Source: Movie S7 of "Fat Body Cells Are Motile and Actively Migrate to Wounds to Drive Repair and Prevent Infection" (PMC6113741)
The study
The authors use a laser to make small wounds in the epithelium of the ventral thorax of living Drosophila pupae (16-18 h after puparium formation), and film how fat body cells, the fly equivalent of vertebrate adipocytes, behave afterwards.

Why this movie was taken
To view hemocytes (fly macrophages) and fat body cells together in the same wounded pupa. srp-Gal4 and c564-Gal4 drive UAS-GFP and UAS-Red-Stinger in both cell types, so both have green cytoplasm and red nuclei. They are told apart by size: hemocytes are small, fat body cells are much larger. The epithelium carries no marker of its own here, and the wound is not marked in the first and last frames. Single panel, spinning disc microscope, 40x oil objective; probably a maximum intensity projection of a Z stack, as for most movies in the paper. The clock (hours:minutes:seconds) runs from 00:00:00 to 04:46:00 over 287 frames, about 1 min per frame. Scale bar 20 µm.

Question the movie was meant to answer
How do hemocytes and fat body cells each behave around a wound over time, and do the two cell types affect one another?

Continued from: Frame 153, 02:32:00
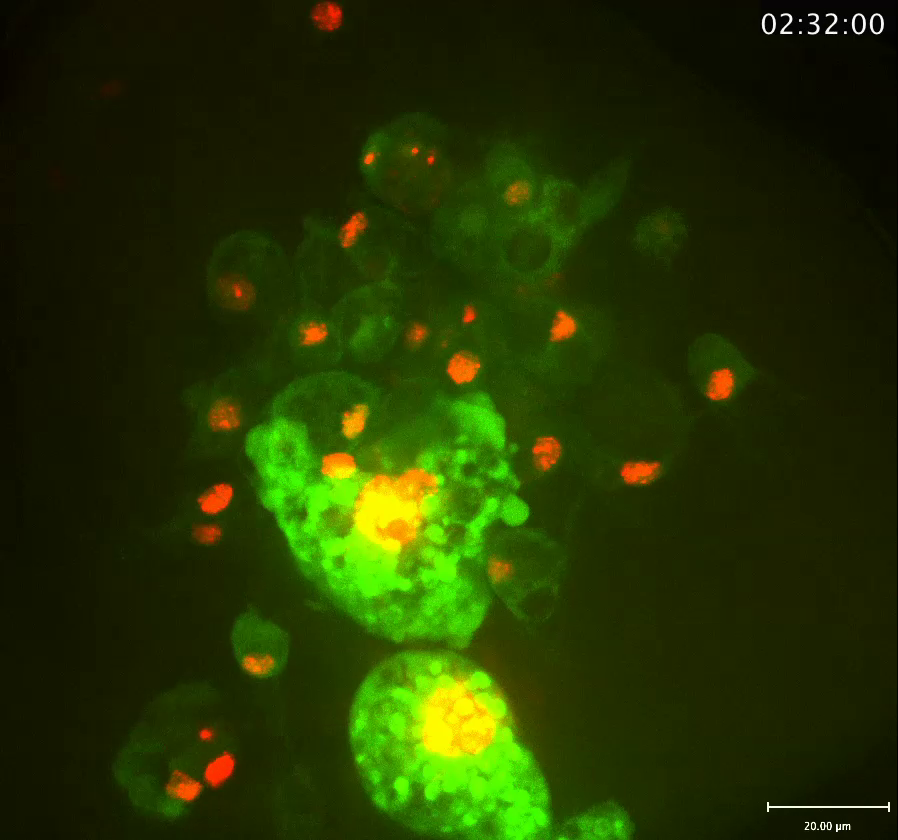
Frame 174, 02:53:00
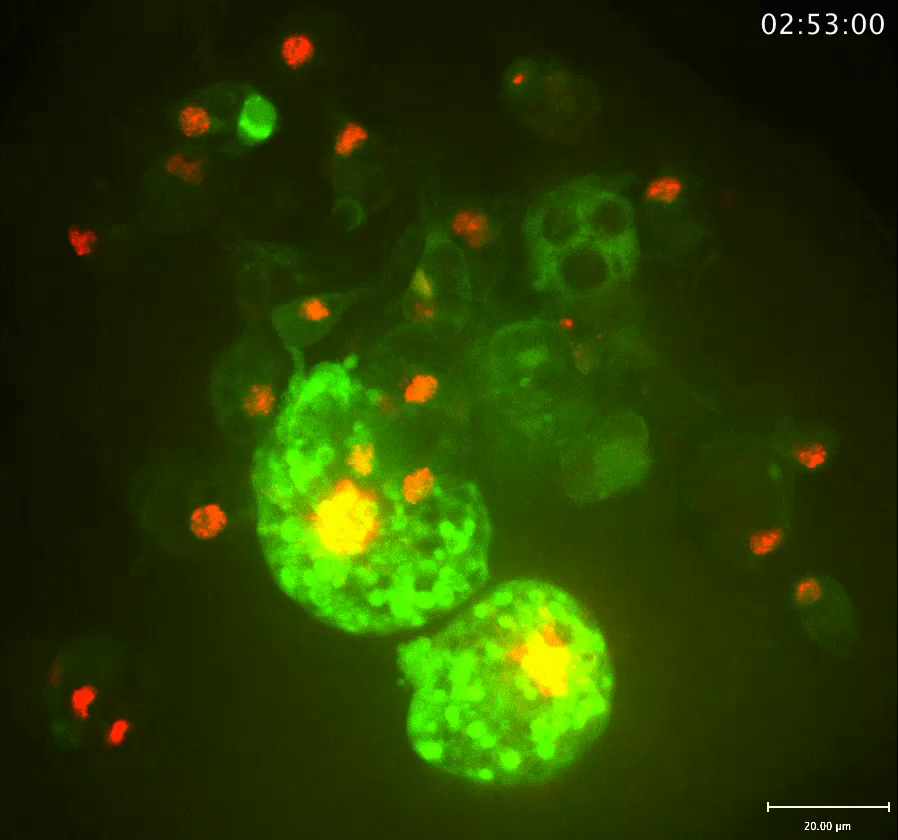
The first fat body cell gives up its two-sided embrace and recommits to one flank, so the posture at 02:32 was brief. Both arms persist to 02:39, but by 02:42 the newer one has shortened while a smooth bleb swells on the older. That arm reaches roughly 15 µm farther, pulls back slightly, and granules replace the smooth tip, as if contraction redirected cytoplasm from one side to the other. The nucleus shifts only about 8 µm, so local anchorage remains likely.

The newcomer meets its rear by about 02:39, blebs near the contact, then slides around it, its nucleus moving about 21 µm in the last 7 minutes. The first cell may block its path inward.

Hemocytes on the opposite side leave: two move outward about 20 µm and one from the core's edge about 28 µm, mostly without visible fat body contact, so attraction may be waning there. A hemocyte beside a GFP-rich body, perhaps the earlier carrier, enters and moves inward about 16 µm.

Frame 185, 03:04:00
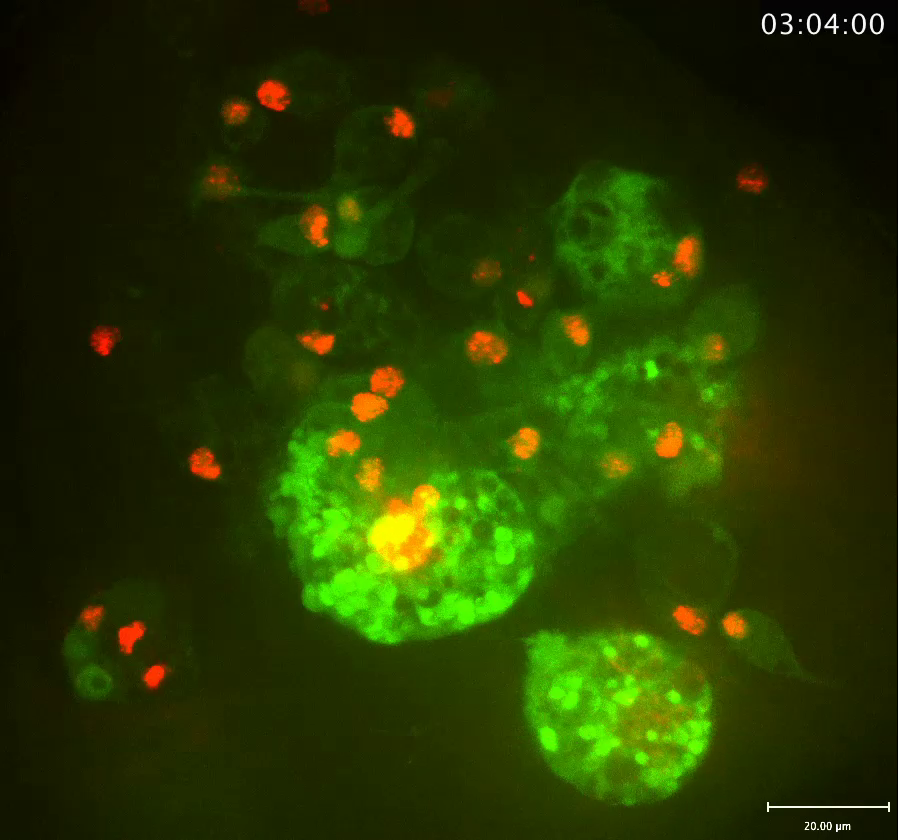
The first fat body cell abandons its favoured flank, while its companion detaches. A bleb swells toward the companion at 02:55, and by 02:57-02:58 smooth lobes bulge from several sides, suggesting a body-wide contraction. Most are gone or granule-filled by 03:00-03:02. The arm ends roughly 10 µm shorter and the nucleus moves about 10 µm toward the other flank, so anchorage is looser than I proposed. A core hemocyte shifts about 9 µm toward the vacated side, probably filling space rather than evicting it.

The companion drifts outward about 15 µm after 02:58 as its nucleus leaves focus; the lobes may have pushed it. A granular patch with a blurred nuclear glow beside it on the opposite side by 03:04 is probably another fat body cell arriving.

One hemocyte crawls inward there at about 2 µm/min while another leaves, so attraction persists despite my suggestion that it was waning. The GFP-rich body also moves inward, then fades by 03:02, consistent with GFP quenching in an acidifying phagosome or focus loss.

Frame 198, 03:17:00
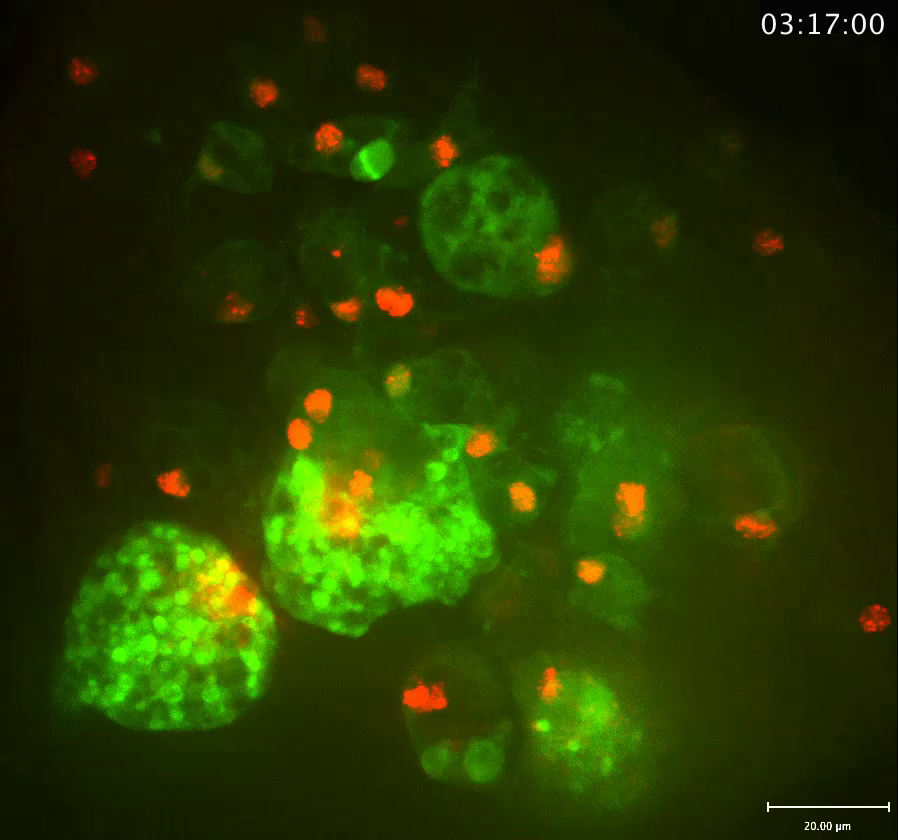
The first fat body cell again cups the wound-side hemocytes with arms on both flanks, while a fresh fat body cell swims up to its outer side. From 03:06 to 03:10 the first cell blebs on its outer side and both flanks, consistent with cortical contraction. Most blebs are gone by 03:13, when a second arm appears beside the core, becoming angular by 03:15 as if tethered there. Its nucleus shifts about 10 µm sideways, so its hold remains loose. Two hemocytes shift about 8 µm the same way, while another leaves, so neither type evicts the other outright.

The newcomer rises from a blurred glow at 03:08-03:10, then advances about 13 µm from 03:13 to 03:17, nose-to-flank with the first cell. The arrival I suspected at 03:04 comes nearer to focus at 03:06-03:08, granules and a large blurred nucleus together, so it is probably a fat body cell; it then sinks without docking, its nuclear glow lingering until about 03:15. The old companion stays detached.

A large phagocyte-like cell packed with nuclear and GFP-rich bodies travels about 50 µm past the first cell's outer side, fastest as the newcomer emerges, so hemolymph flow may have helped carry it.

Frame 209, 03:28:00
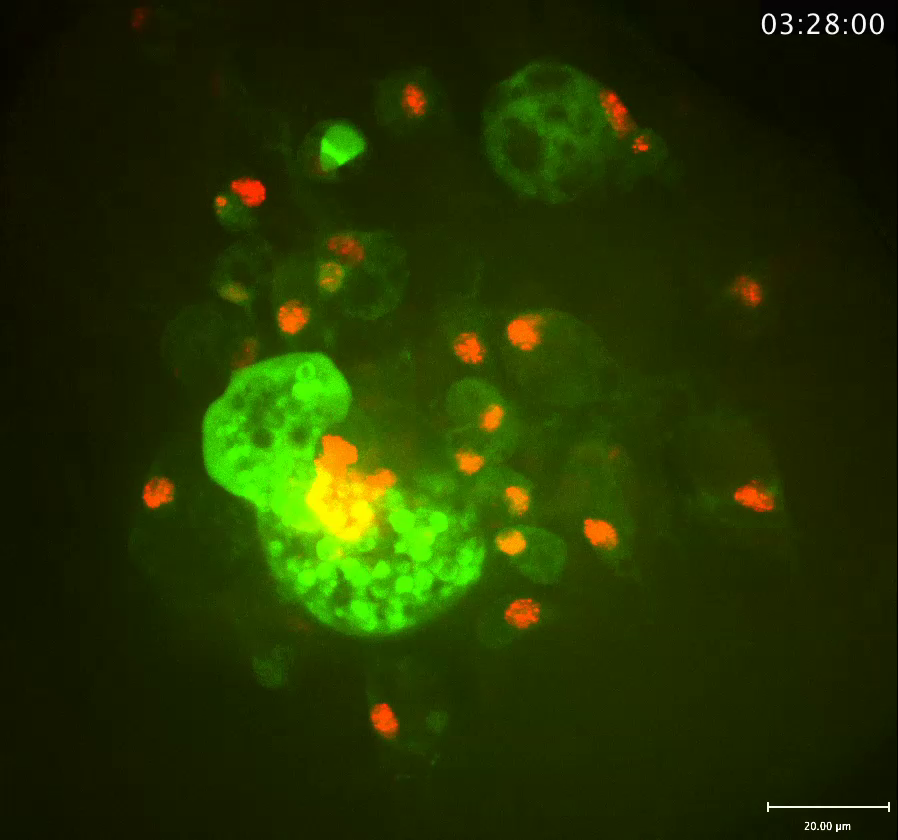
The first fat body cell pours much of its body into one arm on a single flank, giving up the two-flank grip. Smooth blebs stack at that arm's tip from 03:19, extending it about 20 µm by 03:22. It then broadens into a rounded, granule-poor lobe about 24 µm across, with dark inclusions, possibly lipid droplets. The opposite arm shortens and outer blebs vanish by 03:26, as expected if contraction redirects cytoplasm into one weak cortical site. The nucleus barely shifts, so this is reshaping, not travel.

Two hemocyte nuclei beside the growing arm overlap, and one ends about 7 µm closer to the fat body nucleus, probably pressed there. On the vacated flank, two hemocytes crawl inward at about 1.5-2 µm/min, so recruitment continues.

The newcomer detaches by 03:21, briefly blebs back toward the first cell, then sinks from focus. A GFP-rich body fades after 03:17 but is bright again by 03:26, so focus loss now better explains the fading I described at 03:04 than quenching.

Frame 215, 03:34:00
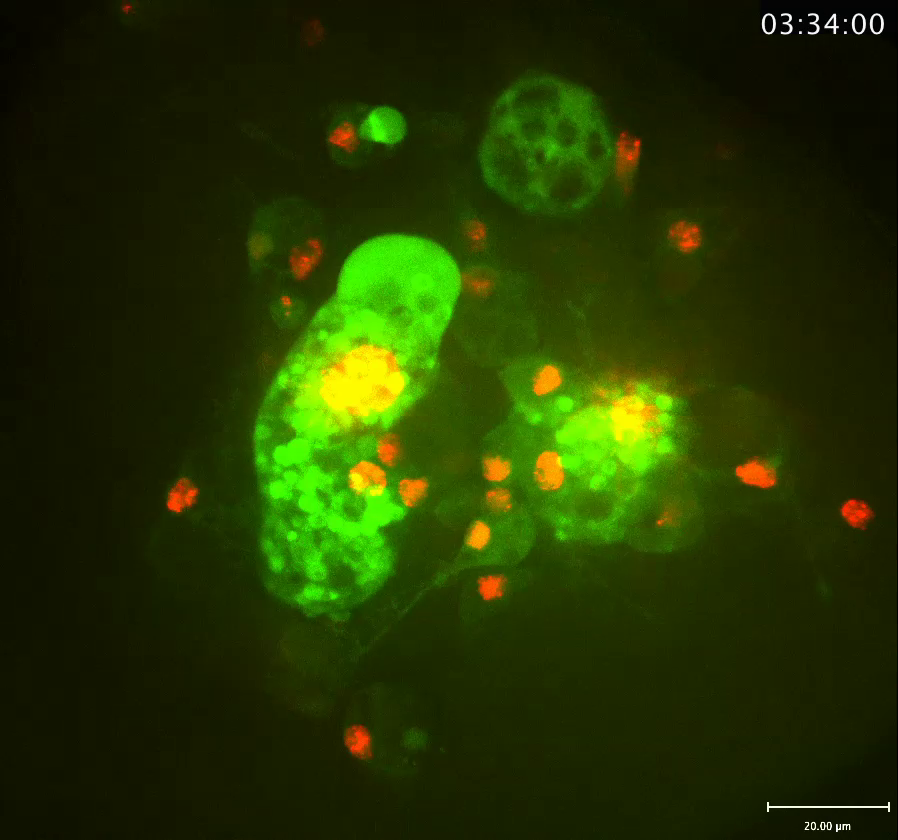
The first fat body cell turns reshaping into travel: cytoplasm fills the arm, then the nucleus follows. The nucleus barely moves until 03:31, then covers about 18-20 µm by 03:34, roughly 6 µm/min. Smooth blebs swell at the arm's tip from 03:32, merging into a broad dome by 03:34 as the opposite arm retracts and the crescent straightens, which fits cortical contraction driving flow one way. The present hemocyte core lies along its flank, but measured against the place where hemocytes first converged the move is inward: the nucleus goes from about 17 to about 5 µm from that centre, if the tissue has not drifted. Beside its former nuclear position, hemocytes stay behind, so those I called "pressed" are not held. Two others crawl about 8 µm inward by 03:31, but at least one reverses as the dome reaches it, probably pushed.

On the opposite side, another fat body cell rises from depth, granules first and nucleus by 03:34, overlapping hemocytes without visibly scattering them. One hemocyte there was already crawling inward and continues at about 2 µm/min, so the overlap does not stop it.

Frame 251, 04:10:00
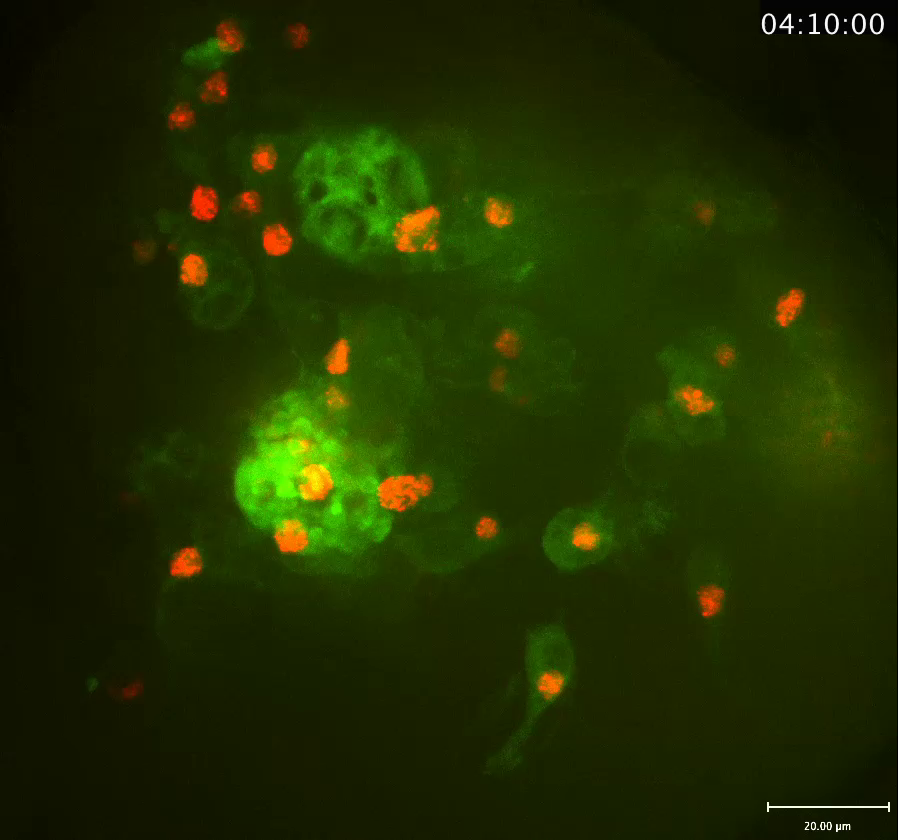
Fat body occupancy of the wound peaks, then declines as the cells detach, while hemocytes persist. The first fat body cell's "travel" at 03:34 proves temporary. At 03:35-03:36 its dome gives way to a smooth lobe on the opposite face, which reaches across the hemocyte core to the second fat body cell, as if contraction had switched axis; by 03:38 the lobe is resorbed, and by 03:40 the body has rounded and the nucleus has moved back about 14 µm. The second cell rises fully into focus opposite it, about 30 µm across, and by 03:46 a third joins, so three surround the core. Hemocytes are not evicted: nuclei within about 40 µm of the site rise from roughly 13 to 17 while the fat body cells are docked, thinning only toward 04:10.

The third sinks from focus by 03:52-03:58. The second turns knobbly, backs away about 12 µm and is gone by 04:04. The first stays but dims, its own large nucleus no longer clear by 04:10, so it is probably lifting into deeper hemolymph. Fading wound attraction or adhesion could explain these exits; closure is unmarked. Hemocytes now lie dispersed around the sparse centre, several gathered on one flank, while the large vacuolated cell, probably a phagocyte, shifts about 30 µm toward them.

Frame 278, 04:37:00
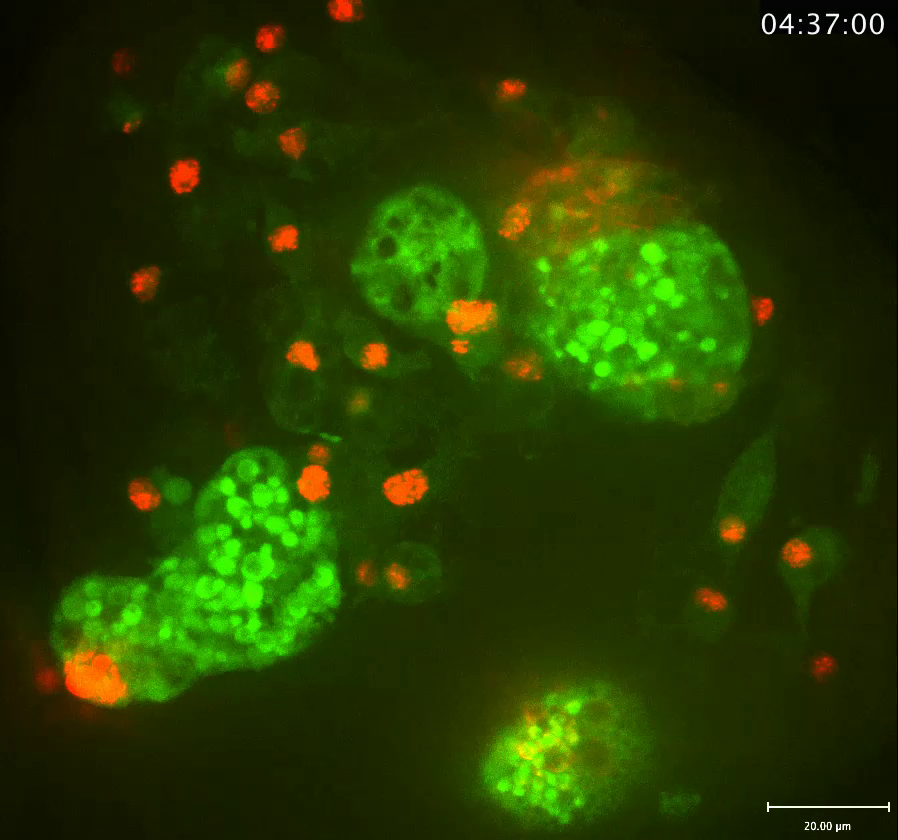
Fat body cells return to the wound region, so the "collapse" at 04:10 was premature. The cell I took to be lifting away, if it is the same one, is back in focus by 04:14-04:19, about 37 µm across with a distinct nucleus. Its nucleus then moves to the outer rim and outward, about 35 µm from 04:19 to 04:28 at roughly 4 µm/min, and blurs by 04:30. At 04:31-04:33 a smooth lobe swells beside it, and from 04:34 a constriction separates a small nucleus-bearing lobe from a large granular body that lingers beside the hemocytes. Either one cell is being pinched, as a travelling actomyosin ring could do, or a second cell has risen against it; these markers do not decide.

Two hemocytes overlapping it at 04:14 hardly move as it slides off, so they are probably held by another substrate.

A second fat body cell skirts the periphery, dips from focus and apparently re-emerges. Another rises beside the vacuolated phagocyte after 04:28, reaching 35 µm across. Hemocytes regather centrally by 04:24-04:28, then thin as it spreads; displacement, departure or masking could explain this.

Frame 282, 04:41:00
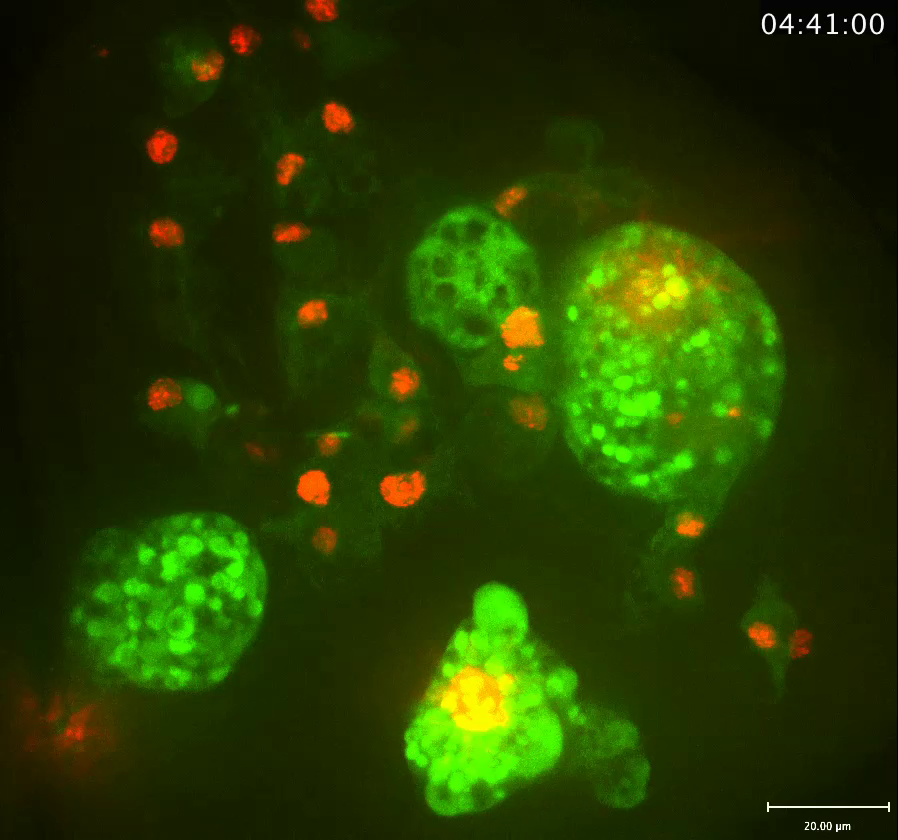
The fat body cells keep changing partners at the wound: one rounds up away from the hemocytes while another blebs its way in. The large granular body recoils within two minutes, narrowing to a tail and then rounding to about 30 µm across with no visible nucleus. The small nucleus-bearing part, with a few granules of its own, sinks from focus more than 30 µm from the body's centre. This separation favours two overlapping cells over one pinched cell, although a deep connection between them cannot be excluded. The brightest core hemocytes beside it shift less than 1 µm, supporting independent adhesion, but a rounded hemocyte drifts outward and vanishes by 04:39, probably detached.

The approaching cell first blebs sideways and outward, resorbs those blebs, then rises into focus with a clear nucleus and a smooth lobe about 9 µm wide facing the wound. Its front advances roughly 15 µm, fitting contraction redirected inward.

The other fat body cell lengthens to about 45 µm, and the neighbouring vacuolated phagocyte shifts about 9 µm partly alongside it, perhaps dragged. One nearby hemocyte crawls inward at about 2 µm/min, so recruitment persists.

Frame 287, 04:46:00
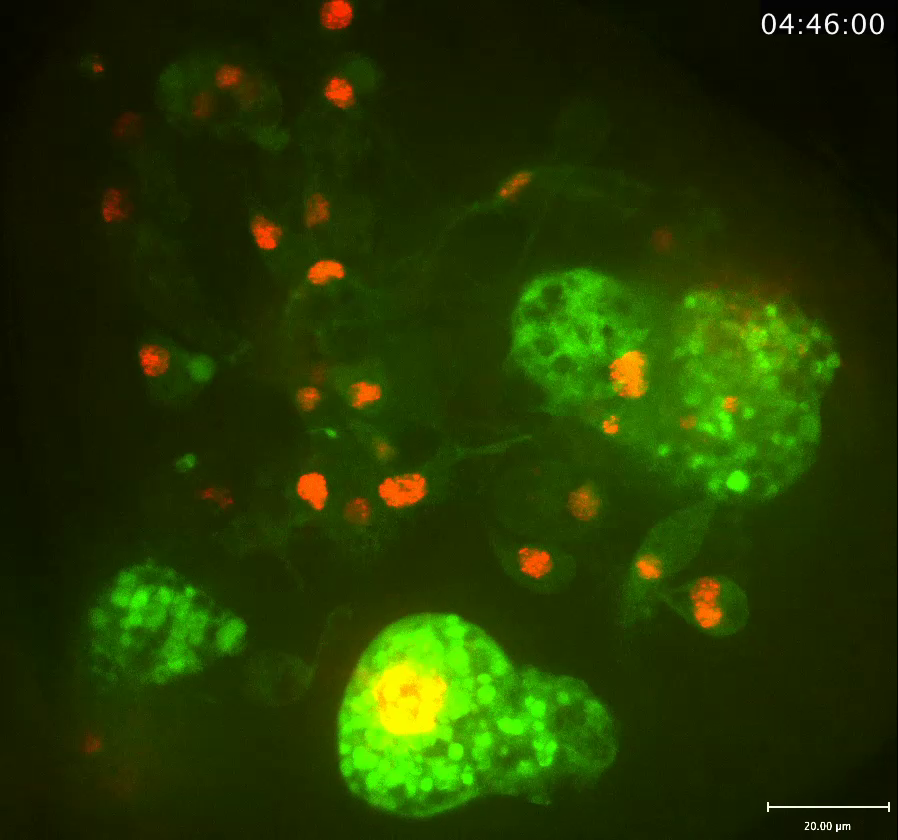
The fat body cells end the film disengaging or moving sideways, while hemocytes hold the central site. The approaching cell's inward push, which I described at 04:41, proves brief: its wound-facing lobe is resorbed by 04:42, granules refill that end, and its front finishes about 5 µm back. From 04:43 the body rounds into a smooth dome and its nucleus travels about 11 µm sideways, as if cortical contraction had found a new axis. The departing cell shrinks from focus with a small bleb.

The third fat body cell also dims and shifts outward, probably sinking. The vacuolated phagocyte moves the same way, about 19 µm, more than its neighbour and until they overlap, so flow or pulling could explain it better than simple dragging.

Two core hemocytes stay within 1 µm. Another extends a thin process inward, then crawls about 24 µm toward them at roughly 5 µm/min, so attraction persists at the end, while two on the far side move outward and fade. Neither cell type excludes the other; closure remains unmarked.

